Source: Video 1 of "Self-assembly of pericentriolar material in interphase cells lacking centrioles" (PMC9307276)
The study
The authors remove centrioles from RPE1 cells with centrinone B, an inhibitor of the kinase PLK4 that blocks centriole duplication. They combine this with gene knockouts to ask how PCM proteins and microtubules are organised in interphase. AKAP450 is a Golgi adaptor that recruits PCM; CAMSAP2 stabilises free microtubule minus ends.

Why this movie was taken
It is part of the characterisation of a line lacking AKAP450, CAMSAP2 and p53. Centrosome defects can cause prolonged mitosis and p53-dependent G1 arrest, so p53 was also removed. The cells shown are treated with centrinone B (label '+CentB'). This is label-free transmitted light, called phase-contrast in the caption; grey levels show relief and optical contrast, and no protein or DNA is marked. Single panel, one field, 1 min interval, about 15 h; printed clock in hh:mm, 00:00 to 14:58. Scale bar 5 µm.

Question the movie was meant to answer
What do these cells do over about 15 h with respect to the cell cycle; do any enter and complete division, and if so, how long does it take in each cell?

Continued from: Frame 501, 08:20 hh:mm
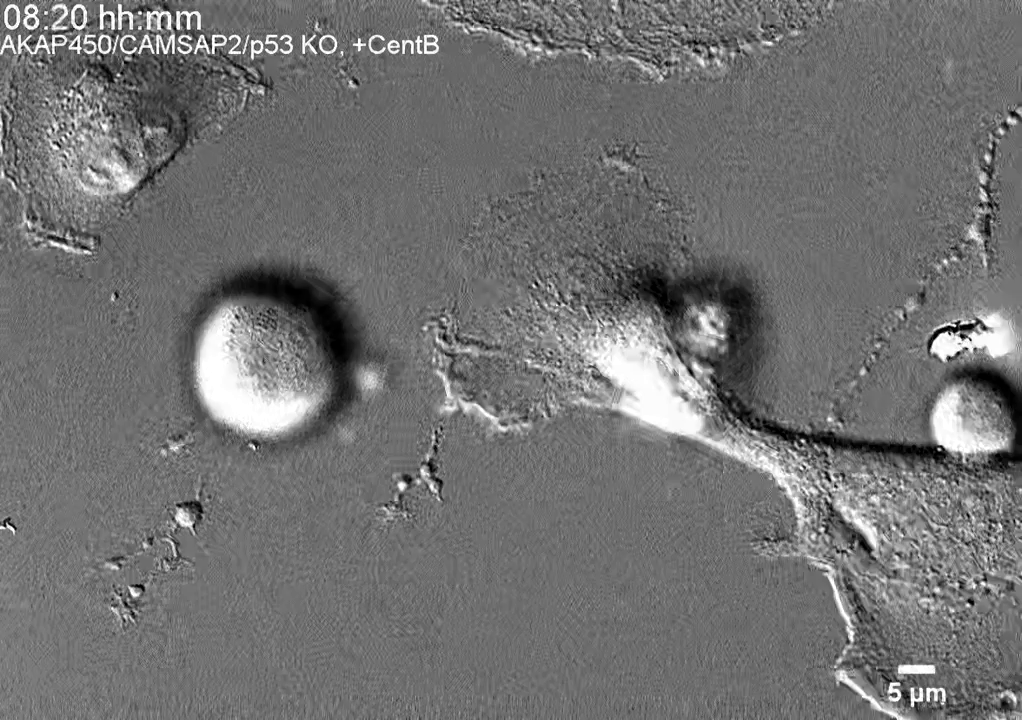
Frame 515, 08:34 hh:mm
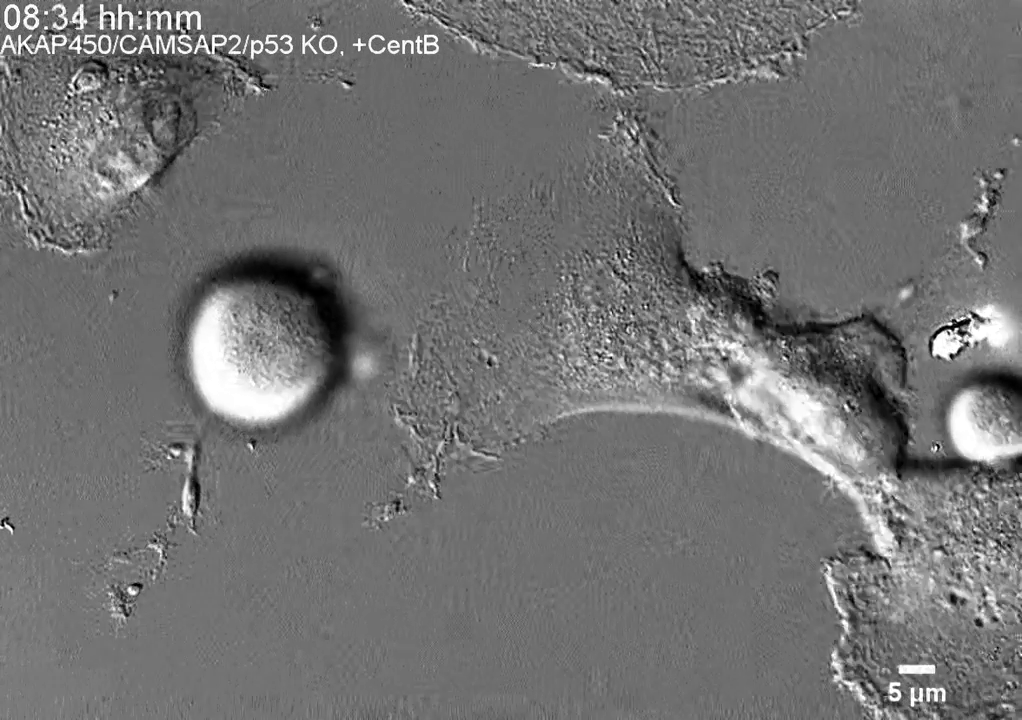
The central cell's post-mitotic progeny are rebuilding adhesions. The raised body that I thought might be a bleb or fragment now behaves like part of a living, spreading cell. By 08:24 it lengthens along the stalk. By 08:28 it merges in outline with the thick mass as a broad dome, and by 08:32–08:34 it extends a thin, ruffled lamella into the gap, probably by Arp2/3-driven actin assembly. The opposite fan keeps flattening over a smooth, taut arc. Two spreading fronts favour two daughters, but no cleft, midbody or pair of nuclei separates them, so one cell after failed cytokinesis remains possible.

As the new front reaches the beaded tether, the tether breaks and collapses into a short remnant. The stalk tapers to a pointed tip at the lower-right cell, suggesting its attachment there is being drawn in.

The lower-left cell stays round and unfurrowed, roughly 115–130 minutes after rounding, as expected if its checkpoint is unsatisfied. A strand beneath it straightens around a stretched bead, so some retraction fibres probably still bear load.

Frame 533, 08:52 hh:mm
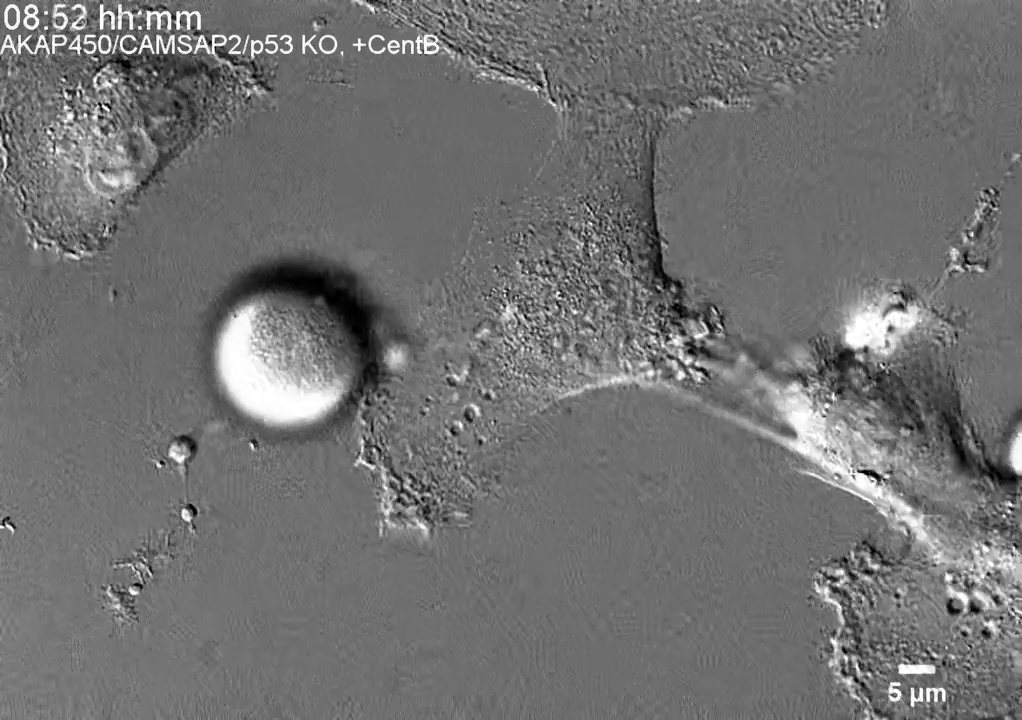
The central cell's progeny now pull apart as two cell bodies, so two daughters become the leading reading over failed cytokinesis. Until 08:36 they form one continuous mass. From 08:40–08:44 their granular bodies move in opposite directions, and by 08:52 only a smooth, narrowed neck, bordered by the taut arc, joins them. Opposed traction probably stretches this link, as newly divided cells often do before abscission. No midbody or pair of nuclei is resolved, so completed cytokinesis is still inferred.

The left daughter drives a ruffled lamella up to the round cell's edge by 08:52; new clear vesicles behind the front are probably macropinosomes. Its upper arm broadens against the upper cell with a concave, probably contractile border. The right daughter's ruffle seems to catch the nearby debris around 08:40 and then subsides.

The lower-left cell remains round and unfurrowed at roughly 130–150 minutes, which widens the difference between the two cells' mitotic timing. The strand beneath it has pearled into two beads.

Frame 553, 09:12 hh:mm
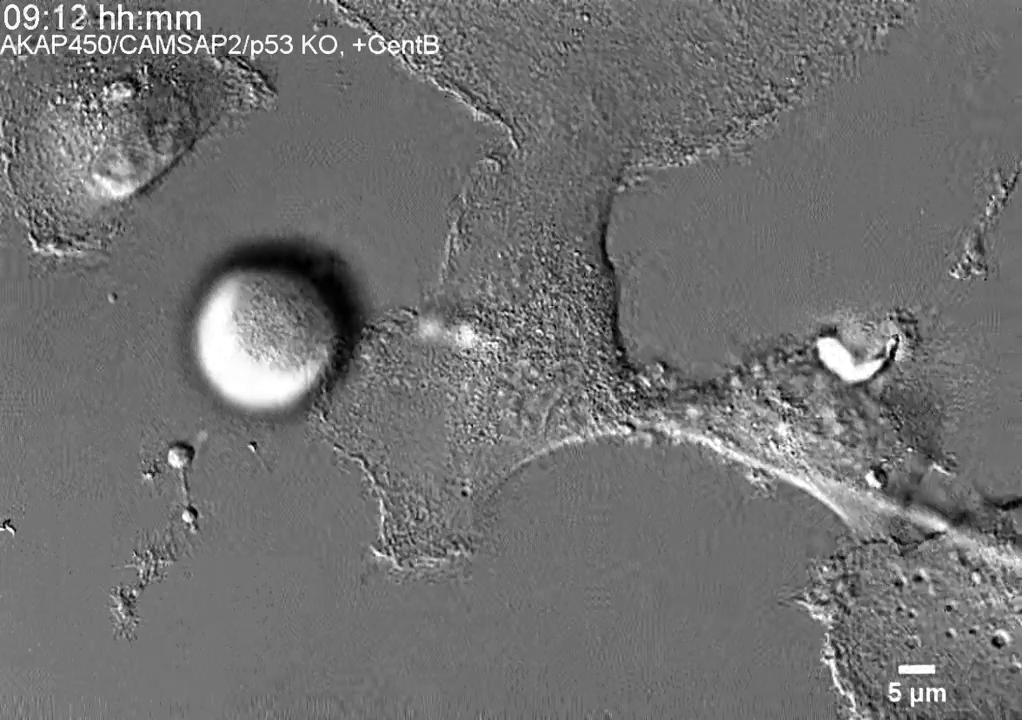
The central cell's progeny keep spreading, and their two bodies come back toward each other. The smooth neck persists until about 09:04; then, by 09:08–09:12, the right daughter's granular margin flattens leftward along it and most of the gap between the bodies closes. The stretching at 08:52 was therefore not a steady pulling apart. Merged outlines alone cannot show whether the link still joins the daughters or whether separated daughters now overlap. A continuous taut arc underlies both, probably a contractile actin cable, and cytokinesis remains inferred.

The left daughter's large vesicles fade by about 09:02, as macropinosomes do when they shrink or fuse. Its lamella reaches the round cell's margin and perhaps slips beneath it by 09:08, while the round cell shifts about 3–4 µm away, perhaps nudged because it is weakly anchored. A blurred body beside the round cell moves onto the left daughter, possibly membrane debris carried rearward by actin flow.

The lower-left cell stays smooth and unfurrowed at roughly 150–170 minutes. Its continued cortical tension fits prolonged mitotic arrest, without apoptotic blebbing.

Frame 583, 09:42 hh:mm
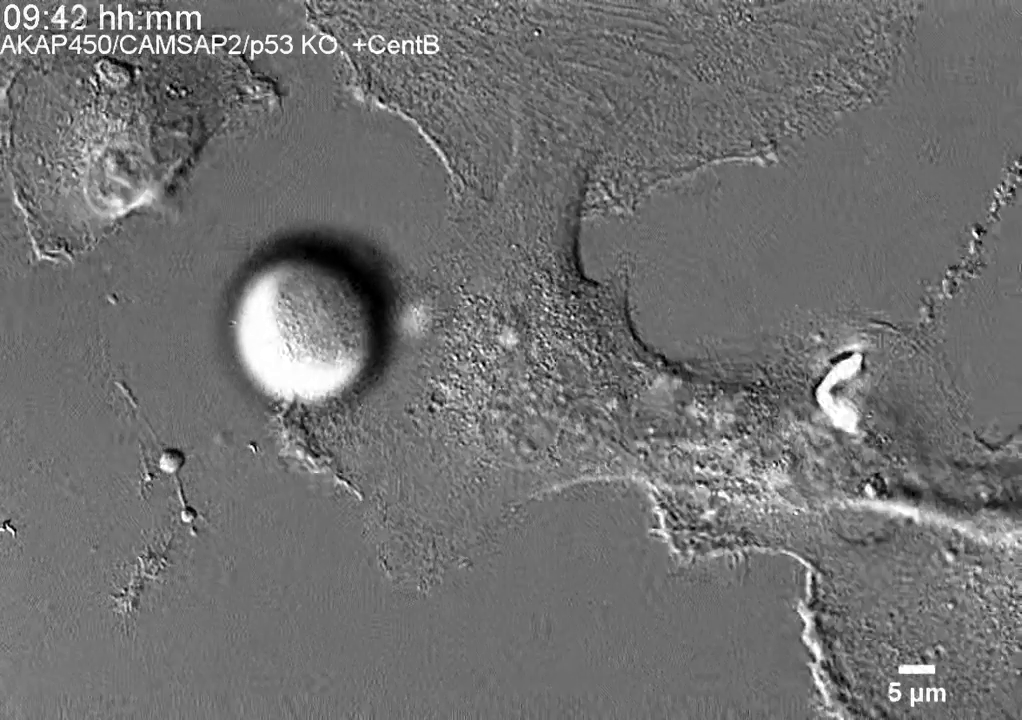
The rounded lower-left cell remains in its mitotic-like state, now about 180–200 minutes after rounding, still smooth and without a furrow or blebs. Its persistence fits sustained checkpoint arrest, although spindle and chromosomes remain invisible.

It also reverses its earlier drift, moving about 5 µm toward the left daughter from 09:22 onward. That daughter's lamella passes around, and probably beneath, the round cell: a ruffle emerges at its lower edge by 09:22, broadens by 09:28, subsides by 09:36 and returns by 09:42. Rearward actin flow could carry a weakly anchored neighbour this way, so pushing alone no longer explains its movement.

The central cell's progeny now form one granular expanse, the former neck having filled in. Overlapping daughters or incomplete cytokinesis both fit, as no boundary between them can be resolved. The right daughter probably opens a new front: a ruffle appears beneath its granular body at about 09:24, on the far side of the taut arc, and by 09:42 it is a broad sheet meeting the lower-right cell's margin.

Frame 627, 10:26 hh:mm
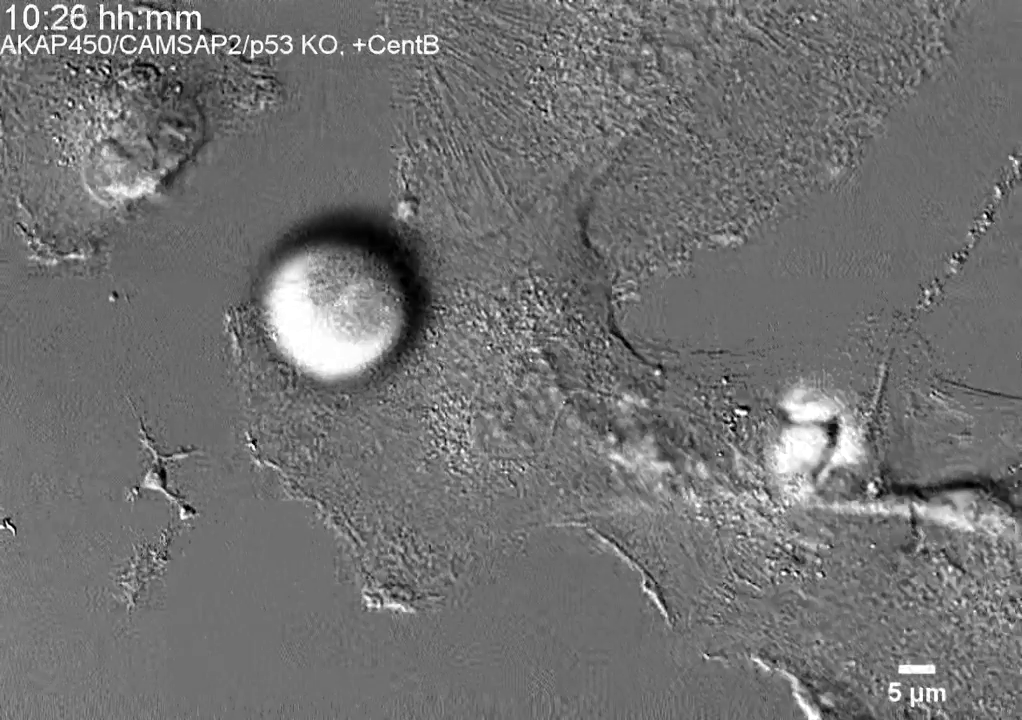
The lower-left cell is still held in its mitotic-like state, about 225–240 minutes after rounding. It stays smooth and roughly 20 µm across, with no elongation, furrow or blebbing. From about 10:10 to 10:22, however, a faint straight band about 8 µm long crosses its granular cytoplasm, and it then tilts or fades. This could be chromosomes gathering into a plate seen edge-on, which would mean that an acentriolar spindle is finally aligning them; without a DNA marker it stays tentative. Checkpoint arrest during slow spindle assembly remains the likely cause of the delay.

The left daughter's lamella now clearly extends past the round cell: its front reappears on the far side by 10:20, so it has probably crawled underneath. The round cell drifts about 5 µm farther over this daughter, which supports passive carriage by actin flow. Around 09:56 a thin process links the lamella to the beaded strand; by 10:04 it has let go, and the strand becomes branched and then slack, as if pulled off its anchors.

The right daughter's sheet folds up at 09:48, flattens by 09:56, and closes most of the gap below the arc. Granules continuous with its body move into this area by about 10:02–10:26, so it is building a territory of its own, away from the left daughter. Whether cytokinesis is complete remains unproven.

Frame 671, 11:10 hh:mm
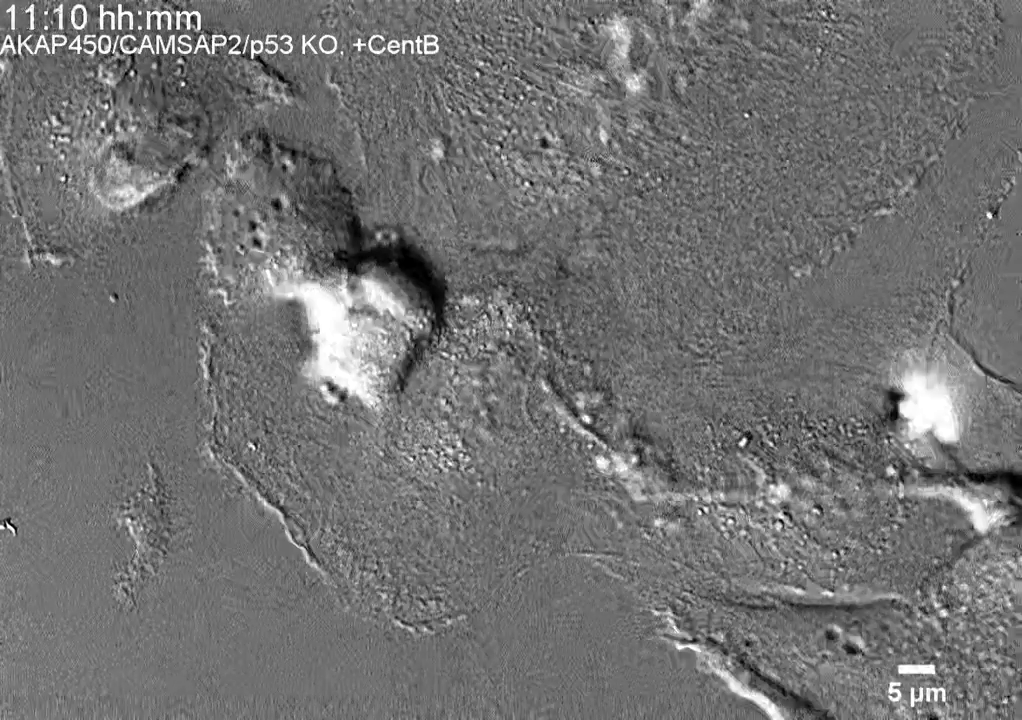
The long-arrested lower-left cell finally leaves its rounded, mitotic-like state, about 230–250 minutes after rounding, against roughly 65–75 for the central cell. At 10:30 it is still round. At 10:32 one side is dented, and by 10:34–10:36 several furrow-like clefts cut it at once into about four lobes arranged like a cross. By 10:40 the lobes are further drawn out, one into a long, bent process. Simultaneous clefts suggest multipolar furrowing, probably from a disorganised acentriolar spindle, though polar contractions during exit could also do this. Whether the checkpoint was satisfied or the cell slipped out of mitosis cannot be told; the plate-like band seen shortly before would fit the former.

The lobes regroup into one lumpy mass by 10:44–10:48, so some or all of the clefts probably regress; no separate daughters or nuclei are resolved. A finger-like extension, out of focus at 10:44, settles and flattens from about 10:50 into a ruffled lamella, with small clear vesicles by 11:10. This rebuilding of adhesions argues against death so far.

The upper cell's lamella meanwhile fills the gap beyond its former concave edge, consistent with resumed actin-driven spreading.

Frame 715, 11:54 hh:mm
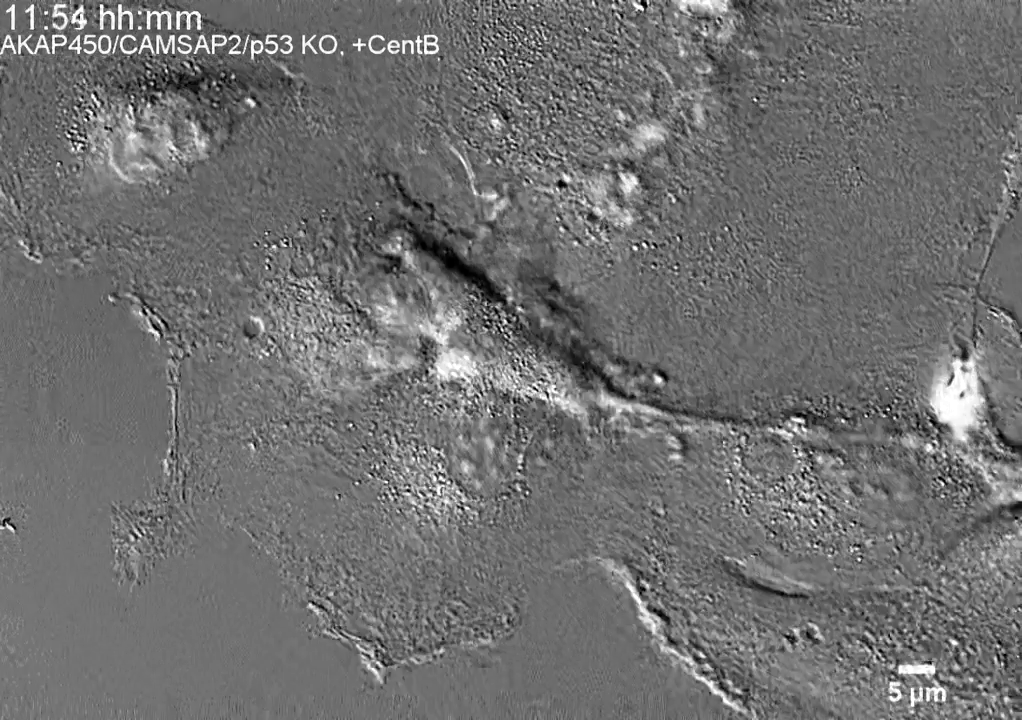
The lower-left cell completes its return to an interphase-like, spread state, which argues against death after its roughly four-hour mitosis. Its lumpy mass smooths into a single dome by 11:16–11:24, while its lamella's clear vesicles fade. The dome then collapses fastest between 11:40 and 11:48, as renewed adhesion and falling cortical tension would allow. Granular cytoplasm spreads out on its left; the granules on its right were there before exit and probably belong to the left daughter beneath it. No furrow or midbody is visible, but thickness and overlap would hide one, so one cell after failed cytokinesis and two overlapping daughters both remain open. A rounded outline, roughly 10 µm across at 11:48, could be a re-formed nucleus.

The right daughter's territory, bounded by a folded crescent from the lower-right cell, begins to show two rounded, nucleus-like outlines from about 11:42–11:48. They lie nearly 50 µm from those in the left daughter, as expected if the central cell put chromosomes into both bodies.

From 11:40 the flattening cell's upper-right edge lengthens, and by 11:48–11:54 it joins a taut border toward the lower-right junction, probably contractile actin aligned across neighbouring cells. The lamella previously assigned to the left daughter advances onto the old adhesion remnants; overlap makes its ownership uncertain.

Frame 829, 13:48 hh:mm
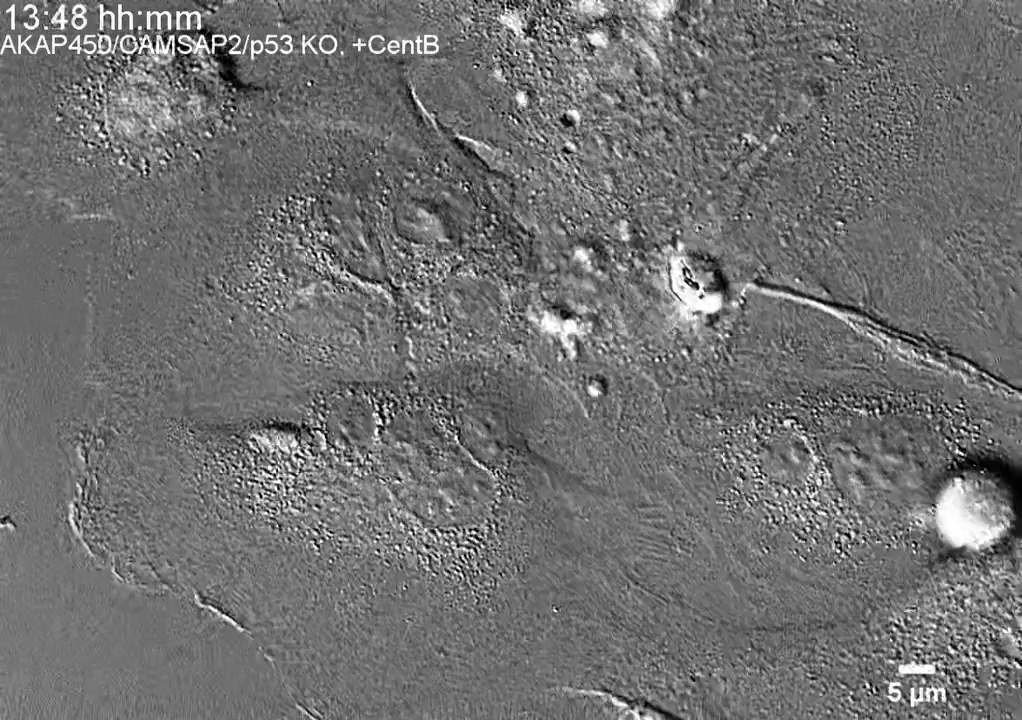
The cells that left mitosis are now flat and interphase-like, and the central cell has most probably divided in two. By 12:04–12:24 its left and right daughters are distinct granular territories whose nucleus-like outlines lie about 50 µm apart, separated by thin, granule-poor lamella crossed at first by a visible cell edge. The right daughter shows one large (about 15 µm) and one small (about 7 µm) outline, and by 13:48 the left shows several of unequal size. Cytokinesis therefore seems complete, but chromosomes were probably shared unevenly or scattered into several nuclei.

The lower-left cell's progeny lie beside the left daughter. A steep-edged, thick body first overlaps a flatter granular one (12:04–12:50), and the ridge it forms thins between about 12:52 and 13:28. By 13:48 about four rounded outlines are visible, two on each side of a fine seam. This fits two daughters with two nuclei each as well as one folded, multinucleated cell after failed cytokinesis. Overlap prevents a decision, and no DNA is marked.

The left lamella advances over 10 µm into free space. The taut border loses its left attachment and retracts as a tapered edge by 13:28. No new mitosis is evident; the bright sphere at the right border, only about 11 µm wide, is more likely a dead cell or detached fragment.

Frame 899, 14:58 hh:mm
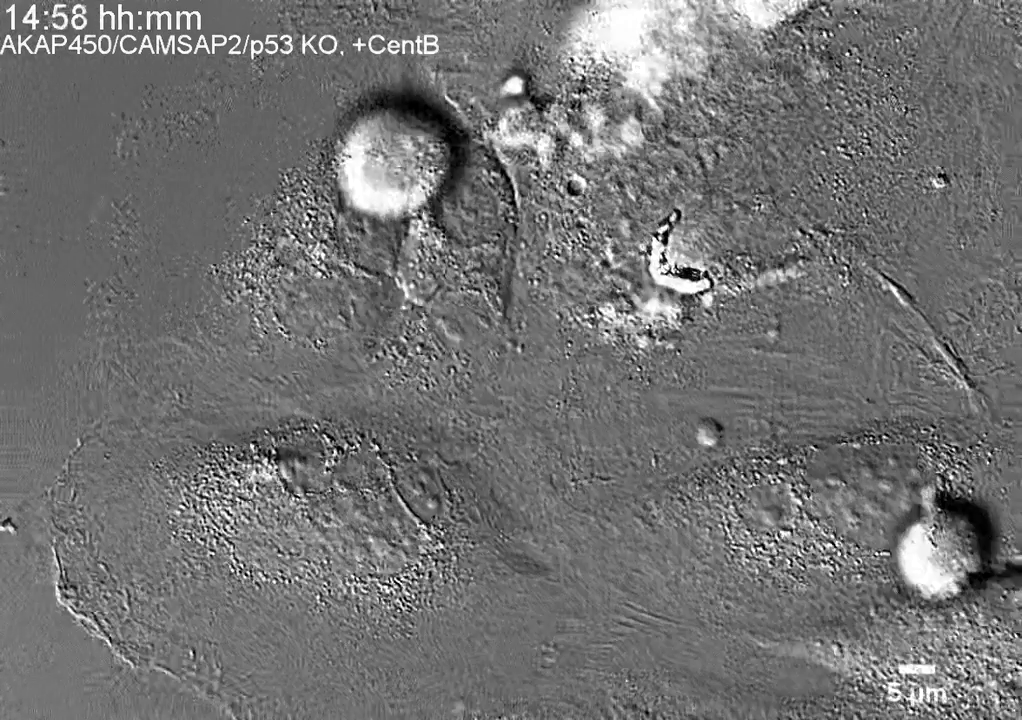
A third cell, probably the upper-left one, now rounds up, so these cells can still enter mitosis late in the movie. At 13:48 it is a flat, granular body. By 13:54 it is a steep dome held by branched retraction fibres, and by 14:02–14:06 it is nearly a sphere about 16–18 µm across, as its adhesions loosen and cortical actomyosin tightens. It is smaller than the two earlier rounded cells, perhaps because it has less cytoplasm or lower ploidy. As its last tethers let go it drifts nearly 20 µm over the neighbouring multi-outlined territory until about 14:44, probably carried while weakly anchored. At the end, roughly an hour after rounding, it shows no furrow, so its mitotic duration and outcome remain unknown.

Beneath it, the seam in the lower-left cell's progeny becomes clearer. From about 14:30 a smooth wedge opens between two granular bodies, each with about two nucleus-like outlines, so two daughters with two nuclei each become the leading reading, though a fold in one cell is not excluded. Overall, two cells left a mitotic-like state after about 65–75 minutes and about four hours; the first most probably divided, the second perhaps did, and none of their progeny visibly re-entered mitosis.

